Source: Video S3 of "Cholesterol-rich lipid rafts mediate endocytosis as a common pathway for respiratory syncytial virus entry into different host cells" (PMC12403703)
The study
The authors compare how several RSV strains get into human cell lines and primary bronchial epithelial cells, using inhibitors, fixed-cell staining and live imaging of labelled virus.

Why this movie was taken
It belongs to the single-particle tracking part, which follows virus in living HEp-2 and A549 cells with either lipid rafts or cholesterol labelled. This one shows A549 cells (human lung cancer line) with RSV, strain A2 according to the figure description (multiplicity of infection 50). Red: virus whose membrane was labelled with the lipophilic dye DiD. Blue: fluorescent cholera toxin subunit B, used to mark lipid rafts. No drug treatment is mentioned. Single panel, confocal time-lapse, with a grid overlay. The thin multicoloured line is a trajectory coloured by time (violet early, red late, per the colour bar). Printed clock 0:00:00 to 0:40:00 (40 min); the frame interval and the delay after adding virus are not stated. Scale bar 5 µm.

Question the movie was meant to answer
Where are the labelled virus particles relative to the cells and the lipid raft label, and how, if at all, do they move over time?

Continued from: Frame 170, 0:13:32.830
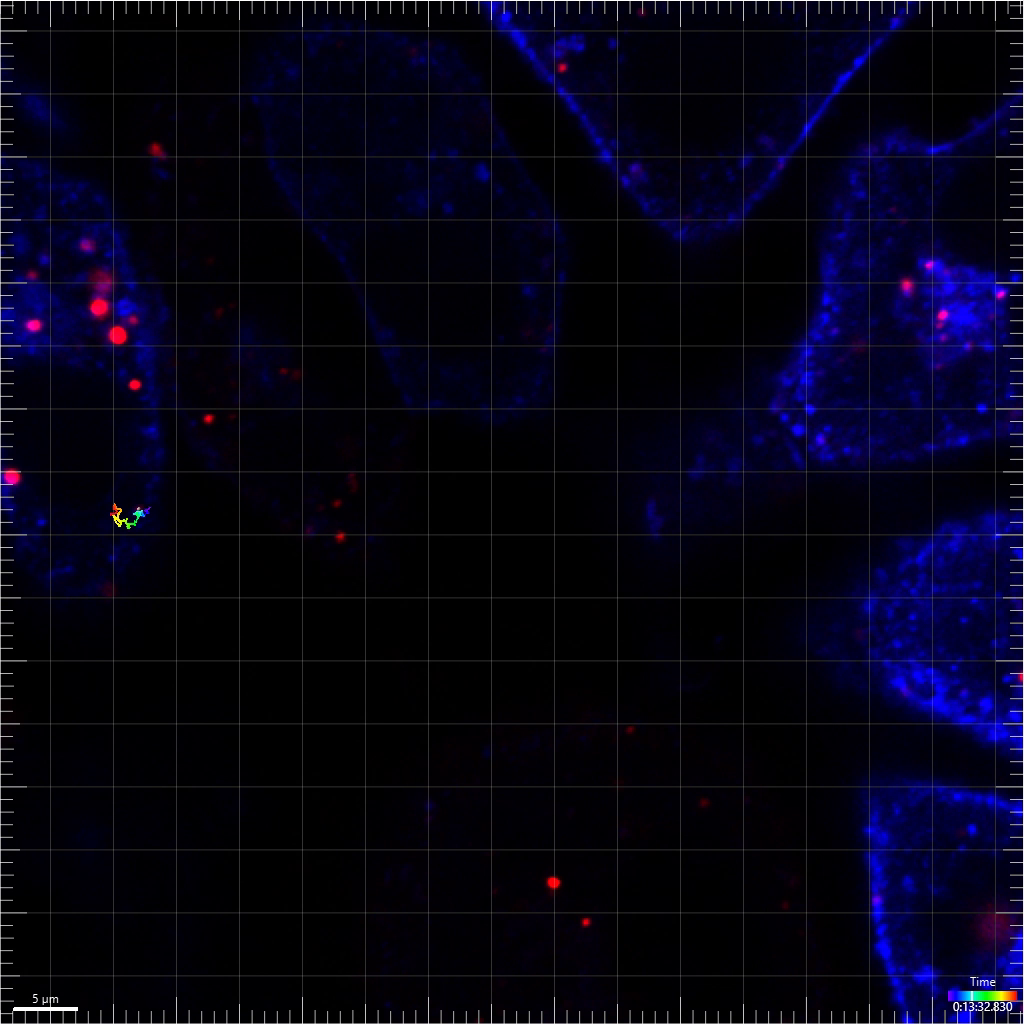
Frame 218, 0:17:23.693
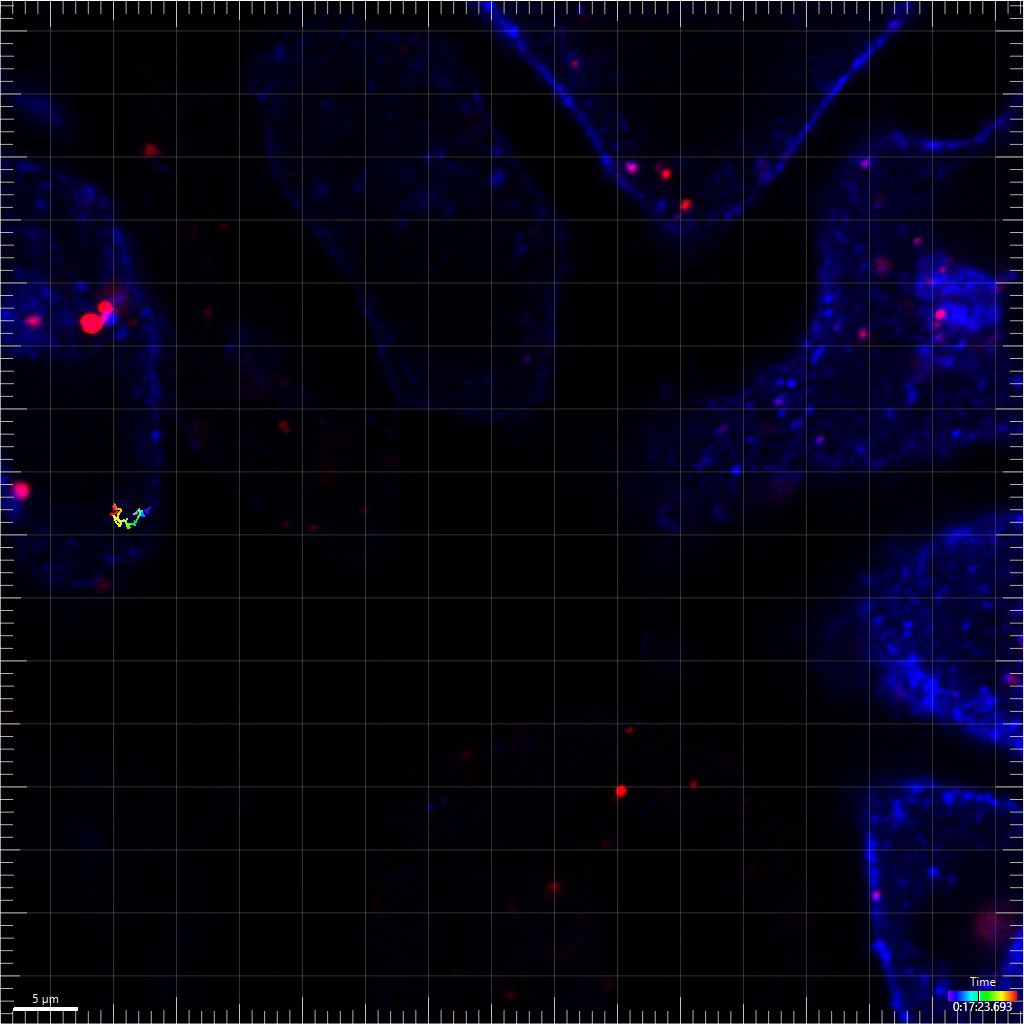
In the right-hand cell, virus-bearing compartments stay loosely held around the perinuclear patch, with no clear net flow either way. One DiD spot remains at the outer patch edge, within about 1 µm and drifting in and out of focus, until about 17:14, then dims. The sharp spot with some GM1 seen roughly 4 µm farther out at 17:23 did not come from the edge: a dim, blurred body had lain there from early in the interval, both were visible together, and the outer one sharpened within about 0.5 µm of its place, probably by rising into the optical plane. A third body, nearer the upper margin, shifts about 1.7 µm outward while changing focus. The main spot inside the patch remains fixed.

Near the upper cell's tip, three bright spots appear within about a minute. One carries GM1 where a faint double-labelled structure lay earlier, so they probably entered the optical plane rather than newly bound.

In the lower cell, one particle stays put but dims, while another bright one appears about 9 µm away, without visible GM1. In the left cell, the large bodies mostly stay in contact yet remain distinguishable at the end, favouring clustering over fusion.

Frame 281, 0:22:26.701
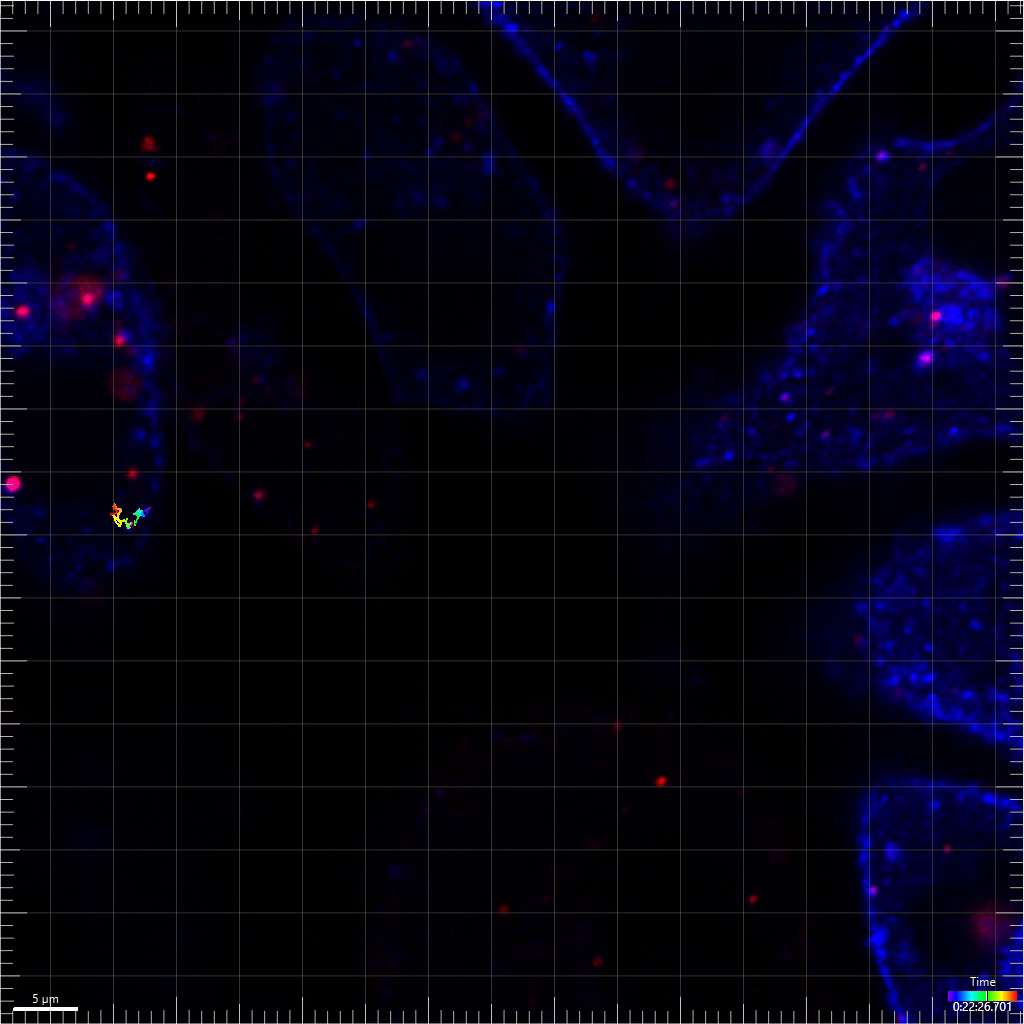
In the right-hand cell, virus-bearing compartments settle into local shuttling, with no net flow toward or away from the GM1-rich perinuclear patch. DiD spots about 6 µm outside the main fixed spot wander outward and back by roughly 2 µm over four minutes, then drop from view. This fits weak, balanced motor pulls or confinement in crowded cytoplasm. Below the patch, a blurred spot is faintly visible early on and comes into focus at about 19:20; it then repeatedly blurs and sharpens within about 1.5 µm, and by the end carries bright GM1. It is probably an endosome bobbing through the optical plane, though gradual accumulation of raft lipid cannot be excluded.

In the upper cell, two of the three spots near the tip fade, while one carrying GM1 shifts about 3 µm and then comes back by about 2 µm.

In the left cell, the clustered bodies separate, regroup and end as a diffuse haze around a smaller spot. Loss of focus is likelier than dye spreading after fusion, since another large body there fades and then returns sharp.

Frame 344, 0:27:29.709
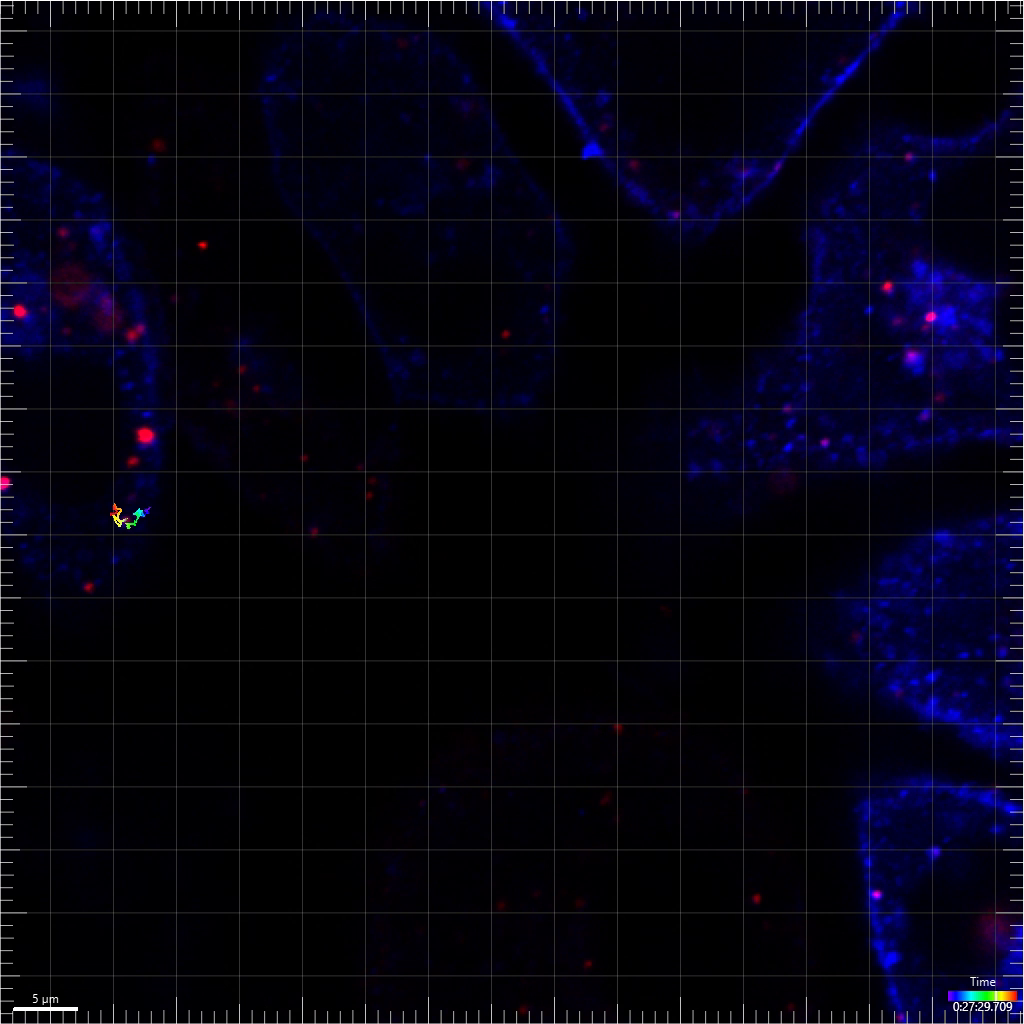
In the weakly labelled area between the left cell and its neighbour, one DiD particle apparently switches from transport to arrest. If its identity holds, it covers about 7.5 µm in under a minute (roughly 0.14 µm/s), then stays within 1 µm for over three minutes, suggesting motor transport followed by tethering, without visible GM1. In the lower cell, a bright particle instead wanders back and forth over about 5 µm and then disappears, while a neighbour stays fixed.

In the right-hand cell, one DiD spot creeps about 2.7 µm to the perinuclear patch edge in 87 s (0.03 µm/s), and others appear there without a visible route. The main spot remains fixed; the double-labelled one below shifts about 1 µm, with DiD becoming offset from GM1, perhaps as separate neighbouring compartments. Between the patch and the lower margin, a DiD spot rests for about a minute and a half and then moves nearly 2 µm inward. GM1 overlaps it only briefly, before the move, so that contact was probably a passing neighbour.

In the left cell, one hazy body sharpens while the largest stays a ring-like haze, so focus loss explains at least the first. In the upper cell, a bright GM1 patch forms at the margin without DiD, probably a membrane fold, so raft concentration does not require visible virus.

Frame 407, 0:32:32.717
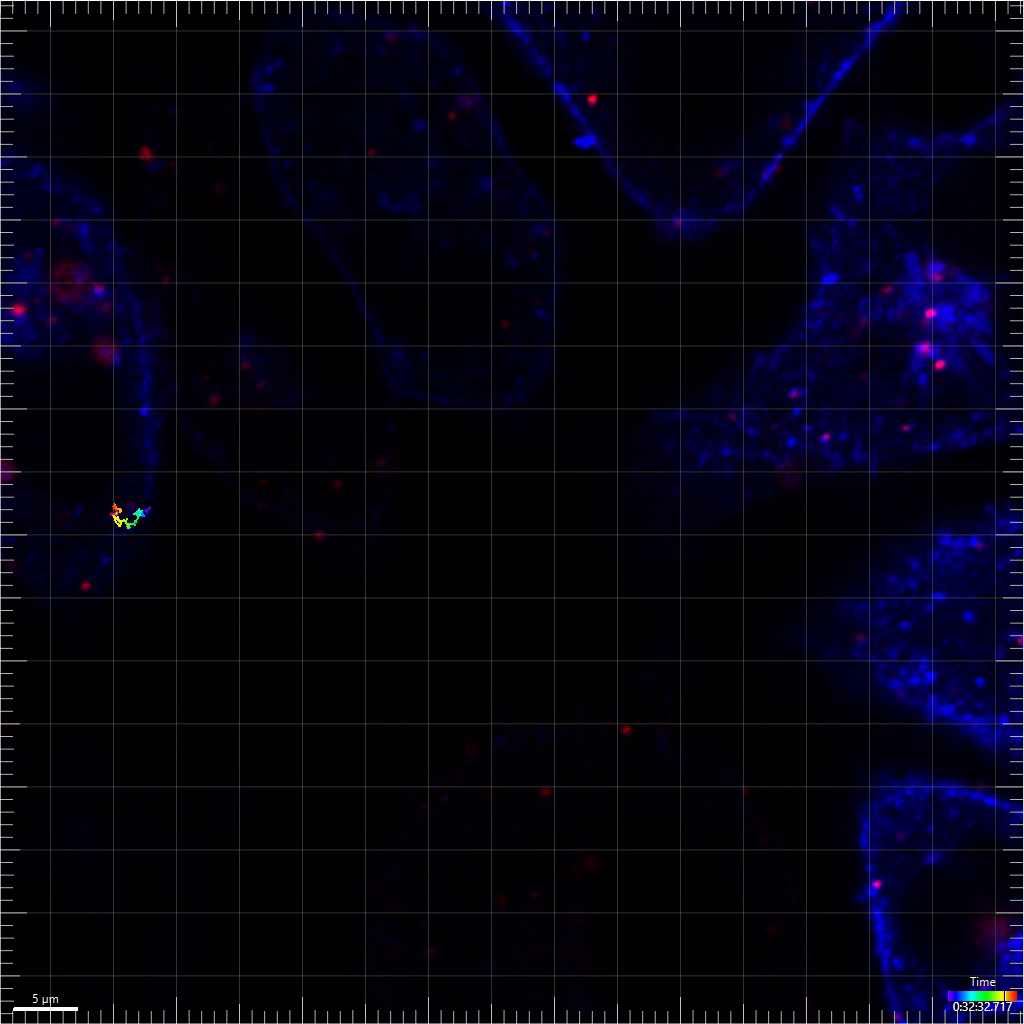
In the right-hand cell, more virus-bearing compartments settle in and around the GM1-rich perinuclear patch. The main DiD spot and its double-labelled neighbour stay put. One spot appears at the upper patch edge, and another sharpens beside the double-labelled one; both remain within roughly 1 µm. One approach is seen directly: soon after 30:20 a DiD spot from the outer cytoplasm moves about 3 µm toward the patch in half a minute (0.1 µm/s), then rests near its outer edge until the end of the interval. This fits inward motor transport followed by loose tethering, though the motor and the tether are guesses and the other arrivals were not seen.

In the bottom right cell, a spot with DiD and GM1 stays at the margin throughout, suggesting virus held at or just beneath the membrane. In the upper cell, a DiD body passes close to GM1 puncta, creeping about 2.7 µm at 0.025 µm/s before fading.

The left cell's large bodies separate, touch and defocus again. In the weakly labelled area beside it, the arrested particle disappears, and a similar one appears about 4 µm away, so the tethering I proposed may have been temporary.

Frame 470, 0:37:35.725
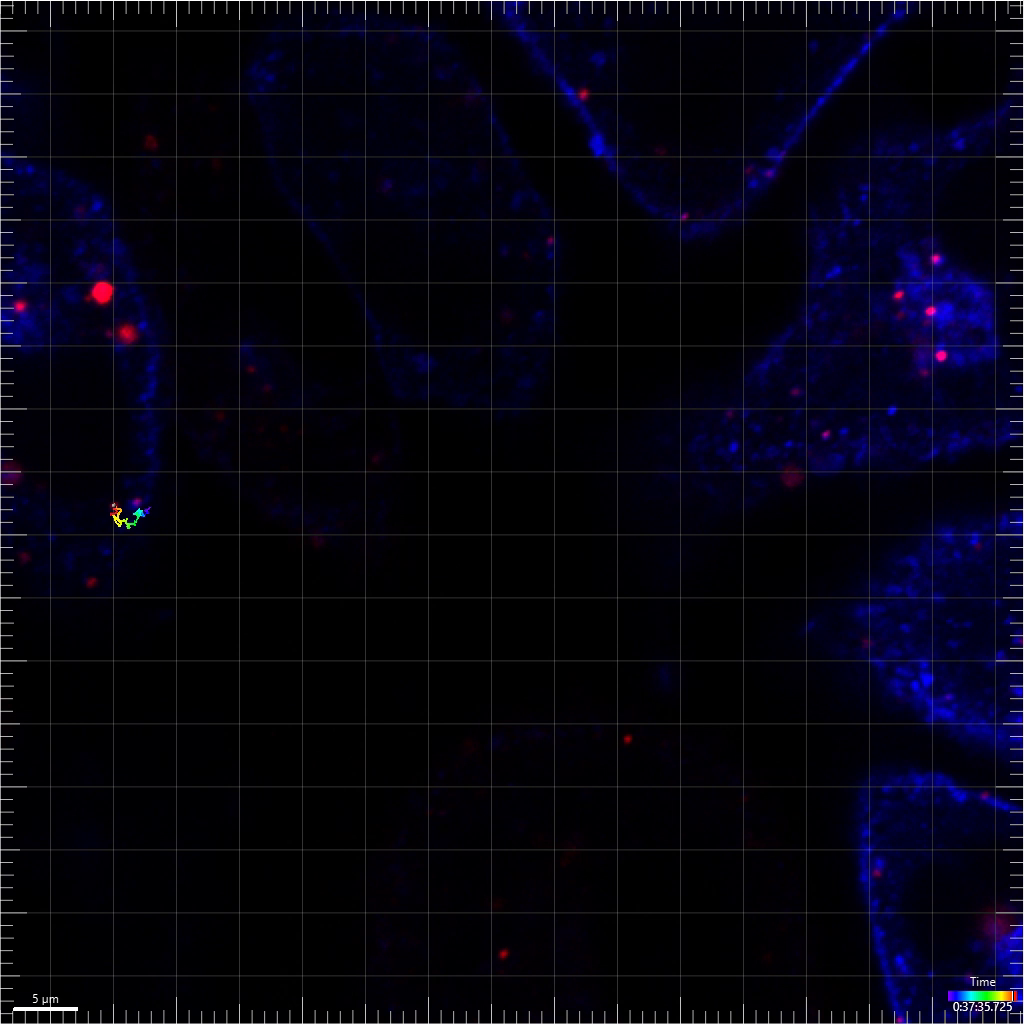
In the right-hand cell, the perinuclear patch still retains virus-bearing compartments, but they are held with different firmness. The main DiD spot again barely moves. The bright one below it shifts about 2.5 µm, partly blurs, and returns near its starting place, so it is probably loosely confined rather than docked. A spot on the outer patch edge, perhaps after a 1 µm inward step, stays within about 0.5 µm for over three minutes. The double-labelled neighbour I described as staying put fades in both DiD and GM1, so it most likely left focus rather than losing raft lipid.

In the left cell, the two large bodies sharpen in turn, the lower first and the upper last, and end about 4 µm apart. At roughly 1.6 µm, the upper one is probably a virus-filled endosome or aggregate, and its return again argues against dye dispersal.

Other virus remains arrested: one particle in the lower cell, without visible GM1, and one at the bottom right cell's margin. The upper cell's marginal GM1 patch persists without DiD.

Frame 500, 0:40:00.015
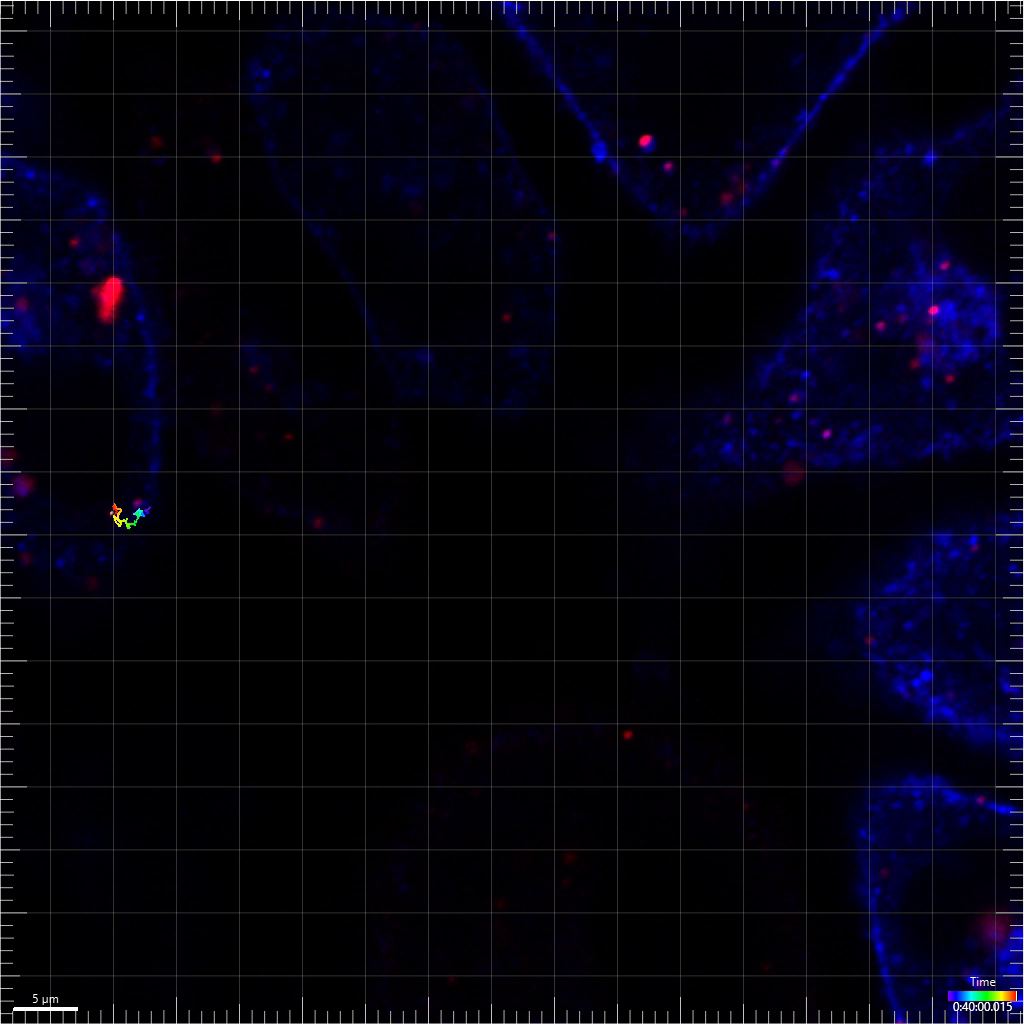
Even the longest-held virus-bearing compartments in the right-hand cell now part from one another, so retention at the GM1-rich perinuclear patch is mostly temporary. The spot that had stayed on its outer edge for over three minutes moves off from about 38:40, covering over 2 µm in a minute, and probably fades out of focus about 4.5 µm farther out. A different DiD spot has meanwhile come into view outside the patch and moved about 1.5 µm toward it. The bright one below gives way to two dimmer spots, by movement or splitting. Only the main spot stays fixed, which weakens my idea of firm docking for the outer one.

In the left cell, the lower large body blurs and later returns, and by the end the pair forms one lobed structure. Earlier separations favour contact over fusion. In the upper cell, a bright DiD body with GM1 beside it appears and shifts about 2 µm within half a minute; its origin is unclear.

The drawn track's marker walks its whole length over the 40 min, netting under 3 µm along about 8 µm of winding, so that particle was largely confined, unlike the fast runs. DiD often travelled with GM1, but also without visible GM1. Neither uptake nor fusion was shown, so infectious entry remains unresolved.

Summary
RSV carries its envelope into contact with host membranes and must fuse with one of them. DiD follows that lipid, while cholera toxin B follows GM1 at the surface and in internalised compartments. At 0:00 the A549 cells already carried virus, so attachment had been missed. From the first minute, some particles ran 2–7 µm, and one probably about 11 µm, at roughly 0.1–0.25 µm/s; others crept at about 0.02 µm/s, and others stayed put, probably reflecting motor-driven endosomes, crowding and tethering.

In the right-hand cell, DiD spots, several with GM1, moved outward to the margin (1–2 min), shuttled to and from the GM1-rich perinuclear patch (3–13 min), gathered around it (25–37 min) and partly dispersed by 40 min. The main spot inside stayed within about 1 µm throughout. In the left cell, large bodies touched by about 1 min, separated by 5 min, regrouped repeatedly and ended as one lobed structure, favouring reversible clustering over complete fusion. Many appearances and losses were probably focal-plane crossings.

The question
The movie answers partly. Virus lies at cell margins, over the cytoplasm and around a perinuclear GM1-rich patch (0:00, 13:32, 27:29, 40:00). Some spots overlap GM1, and a few seem to travel with it (2:09, 3:36 and 7:32 notes). Others move in weakly labelled cells without visible GM1 (1:02, 13:32), so visible raft association is not universal. In the right-hand cell, DiD spots tend to sit on brighter GM1 than nearby positions 1–3 µm away, but with few spots the excess is clear only in later frames. GM1 signal falls to about half over the film, probably by bleaching, so its absence late on is weak evidence.

Movement mixes fast runs, reversals, slow creep and arrest, without sustained flow inward; two approaches to the patch were seen directly (25 and 30 min). The drawn track spans the full 40 min and runs inward by under 3 µm net along about 8 µm of winding, but the particle beneath is hard to see. One optical plane cannot firmly separate inside from surface, and neither uptake nor envelope fusion was seen.

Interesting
1. One spot stays in the perinuclear patch for 40 min while its neighbours leave. It may sit in a late endosome or the Golgi region, or be attached above it. Its persistence is clear; its compartment is a guess. Z-stacks with Rab7, LAMP1 and Golgi markers would test this.

2. Bodies up to about 1.6 µm in the left cell cluster and part, staying bright. They could be virus-loaded endosomes, DiD aggregates, or macropinosomes, which other work found to take up RSV in HeLa cells, with similar requirements in A549 (PMC3623752); in primary bronchial cells another study favours fusion at the plasma membrane (PMC11911548). I am fairly sure the contacts are reversible, but unsure what the bodies are. Dextran uptake, immunostaining for RSV proteins, correlative electron microscopy and a virus-free dye control would help.

3. Cells differ greatly in GM1 label, yet weakly labelled ones carry mobile virus. Abundant GM1 may be unnecessary for binding or transport, though undetected GM1 or other raft types remain possible; moderate confidence in the pattern, low in the cause. Ganglioside-depleted cells, a second raft probe and a fusion reporter could separate binding, transport and entry.

